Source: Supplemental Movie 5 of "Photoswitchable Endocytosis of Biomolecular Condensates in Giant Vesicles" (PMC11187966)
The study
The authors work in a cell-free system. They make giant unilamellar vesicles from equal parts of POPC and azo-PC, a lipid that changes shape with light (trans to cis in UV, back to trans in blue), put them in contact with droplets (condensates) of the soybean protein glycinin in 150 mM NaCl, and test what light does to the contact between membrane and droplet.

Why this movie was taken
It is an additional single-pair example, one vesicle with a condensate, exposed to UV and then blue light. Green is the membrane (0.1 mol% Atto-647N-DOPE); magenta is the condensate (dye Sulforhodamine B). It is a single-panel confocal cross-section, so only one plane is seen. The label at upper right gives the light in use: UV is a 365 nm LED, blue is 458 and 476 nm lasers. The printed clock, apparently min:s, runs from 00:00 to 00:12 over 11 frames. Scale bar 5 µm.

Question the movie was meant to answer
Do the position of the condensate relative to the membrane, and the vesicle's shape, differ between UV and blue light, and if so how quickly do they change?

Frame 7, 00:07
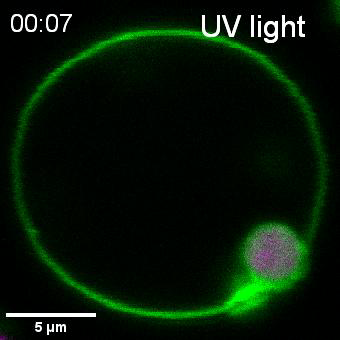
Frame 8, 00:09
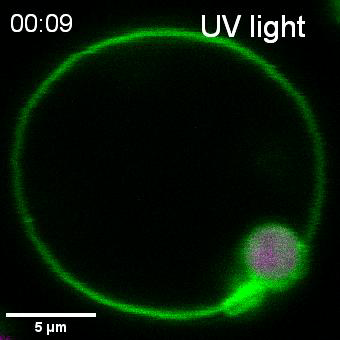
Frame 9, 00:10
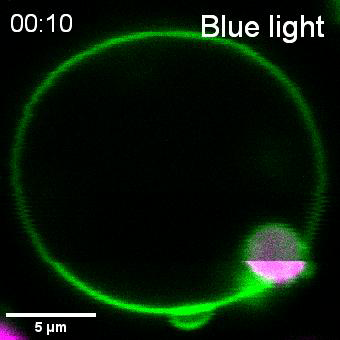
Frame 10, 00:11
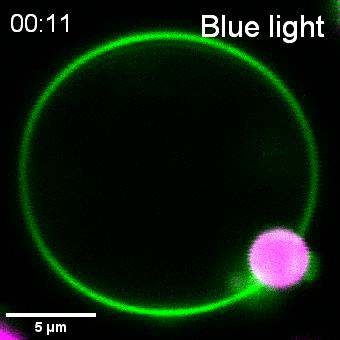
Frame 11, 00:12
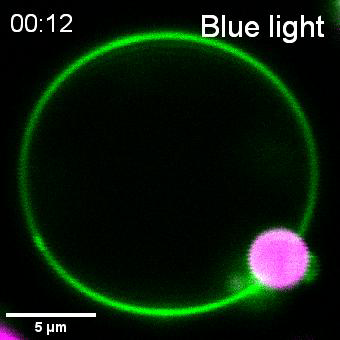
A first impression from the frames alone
A transient outward membrane pocket appears at the switch and is gone one frame later. Seen: at 00:10 a crescent-shaped pocket about 2 µm wide, outlined by Atto-DOPE, bulges outward beneath an unbroken vesicle contour. It is absent at 00:09 and at 00:11. It lies roughly 65 of 375 image rows below the illumination step. If the crop spans the whole scan at about 1.2 s per frame, it was imaged only about 0.2 s after blue began. Known: trans return removes area, so blue light should absorb buds, not make them. Inference: one possibility is lipid released from the folded cluster, which thins in the same scan and slides along the contour before being consumed. Another is that the leaflets or regions switch unevenly, giving a brief spontaneous curvature that favours outward budding before tension wins. An overshoot of this kind would be a distinct intermediate on the way from wrapped to partly wetted.

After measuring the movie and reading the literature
Fleeting outward membrane pocket at the light switch
In one of six UV-to-blue switches viewed, a small outward pocket appears under the vesicle in a single scan just as a nearby clump of folded membrane dims; it is most simply stored membrane being pulled flat, but this was seen only once and its cause is untested.

What cannot be tested comes first: there is one event, one plane and one scan, and none of the other five movies opened repeats it (1 of 6 UV-to-blue switches). Cause and movement are therefore inference.

What is seen is solid. When UV gives way to blue, frame 9 shows a crescent about 2.5 µm wide and 1 µm deep below an intact contour, with a bright rim and dimmer interior. It is absent in frames 1-8. A faint bump remains about 1 µm further left in frames 10 and 11, so the pocket is not wholly gone; that bump lies at the vesicle's lowest point, where a halo is also possible.

The frame records the lights. Background falls at row 192, read as UV off, and the dye jumps at row 260, blue on. If the crop is unscaled, the pocket was imaged about 0.15 s after blue, with the contour already drawn in. Blue light need not have made it. Under UV a bright folded cluster with an outward lobe sits beside the condensate. In frame 9 the lobe is gone, the cluster is dimmer and the pocket bright; by frame 10 that light has not returned to the cluster. The simplest reading is stored membrane being pulled flat. The amounts do not balance, and saturation and condensate signal make them only suggestive.

The obvious rival is motion during the scan. From about the UV-off row the vesicle's sides wobble together, and contours are disturbed at switches in Movies 2, 3 and 7. Movie 3 has a similar lens, but it is one contour drawn twice: its rows match the next frame, shifted (misfit 0.109). The same test fails for this pocket, at 0.285 even with sideways shifts up to 40 px, against 0.116 and 0.066 for controls. A condensate on the same rows is also undistorted. A redraw of the whole vesicle is thus unlikely. A brief local recoil of the membrane, drawn a second time, is not excluded.

Uneven switching of the leaflets, the reader's other idea, has only timing in its favour, and bare vesicles show no outward pocket at two switches.

Fig. S2a shows this vesicle only before and after; the passages and other figures examined do not describe the pocket. Retraction of outward protrusions in blue is published for the same lipid, and bud reabsorption for a soluble switch. What is left is a quick glimpse of a known kind of process. Probability of a stored lobe: about 60%. Fast membrane-only imaging, with the lamp switched without touching the stage, would settle it.

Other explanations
1. Local recoil of the same membrane: the bottom bulges outward just after it was scanned and is drawn a second time. About 20%. For: shaking in this frame; pocket on the side of the condensate. Against: needs a smooth 1 µm bulge within about 10-40 ms; does not explain the lost lobe. Not tested by a check, which covers only shifted copies.

2. Whole vesicle redrawn after a jump. About 8%. For: Movie 3 frame 83 does this (lens starts at the blue-on row 368-369; bottom 375 to 388); Movie 2 frame 48 has stripes, Movie 7 frame 5 ridges. Against; corner condensate undistorted, although it rests apart from the vesicle; the attached condensate is at its final x by rows 275-282.

3. Bud already present out of plane that turned into view. About 8%. For: blurred membrane objects exist off-plane under UV; single plane. Against: no object near x 188 in frames 1-8.

4. New bud from uneven switching of leaflets or regions (overshoot). About 3%. For: timing only. Against: contour already contracted; buffer asymmetry favours inward tubes according to the paper; no outward pocket seen on bare vesicles at 2 switches in Movie 1.

5. Noise, compression or splicing. Under 1%.

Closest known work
Nearest: PMC10625111 (opened, passages). azo-PC vesicles bud outward and reabsorb buds under UV; vesicles doped with azo-PC from outside have outer protrusions that retract in blue, repeatably. Same lipid, same kind of retraction. Left as new: only a sub-second view of one lobe beside a folded cluster and a released condensate.
PMC6096984 (opened, passages): outward buds made in UV are reabsorbed under blue in about 2 min; soluble switch, no condensate.
PMC11187966 (source, opened): same system, fast reversal, pocket not described in passages read.
PMC13289718 (abstract only): motion distortion in line-by-line images, the mechanism of rivals 1 and 2.

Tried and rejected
- Redraw by a shifted whole vesicle: row matching with a positive control (Movie 3) rejects it here.
- Stage or scanner jump: corner condensate in the same rows unchanged within about 2 px; a redraw needs about 15 px.
- First corner-edge test: discarded, it picked up the scale-bar text. Block matching gave offsets up to 4 px on the dim first block.
- Left-right comb correlation in Movie 3: uninformative, undistorted frames gave equally large negative values.
- Row jitter of the left contour below row 262: no clear excess in frame 9, so shaking at the pocket's own rows is not shown.
- Cap row widths alone: fit both a round bud and a moving vesicle, so they do not decide.
- Halo at the top of the vesicle as a sign of focus change: absent.

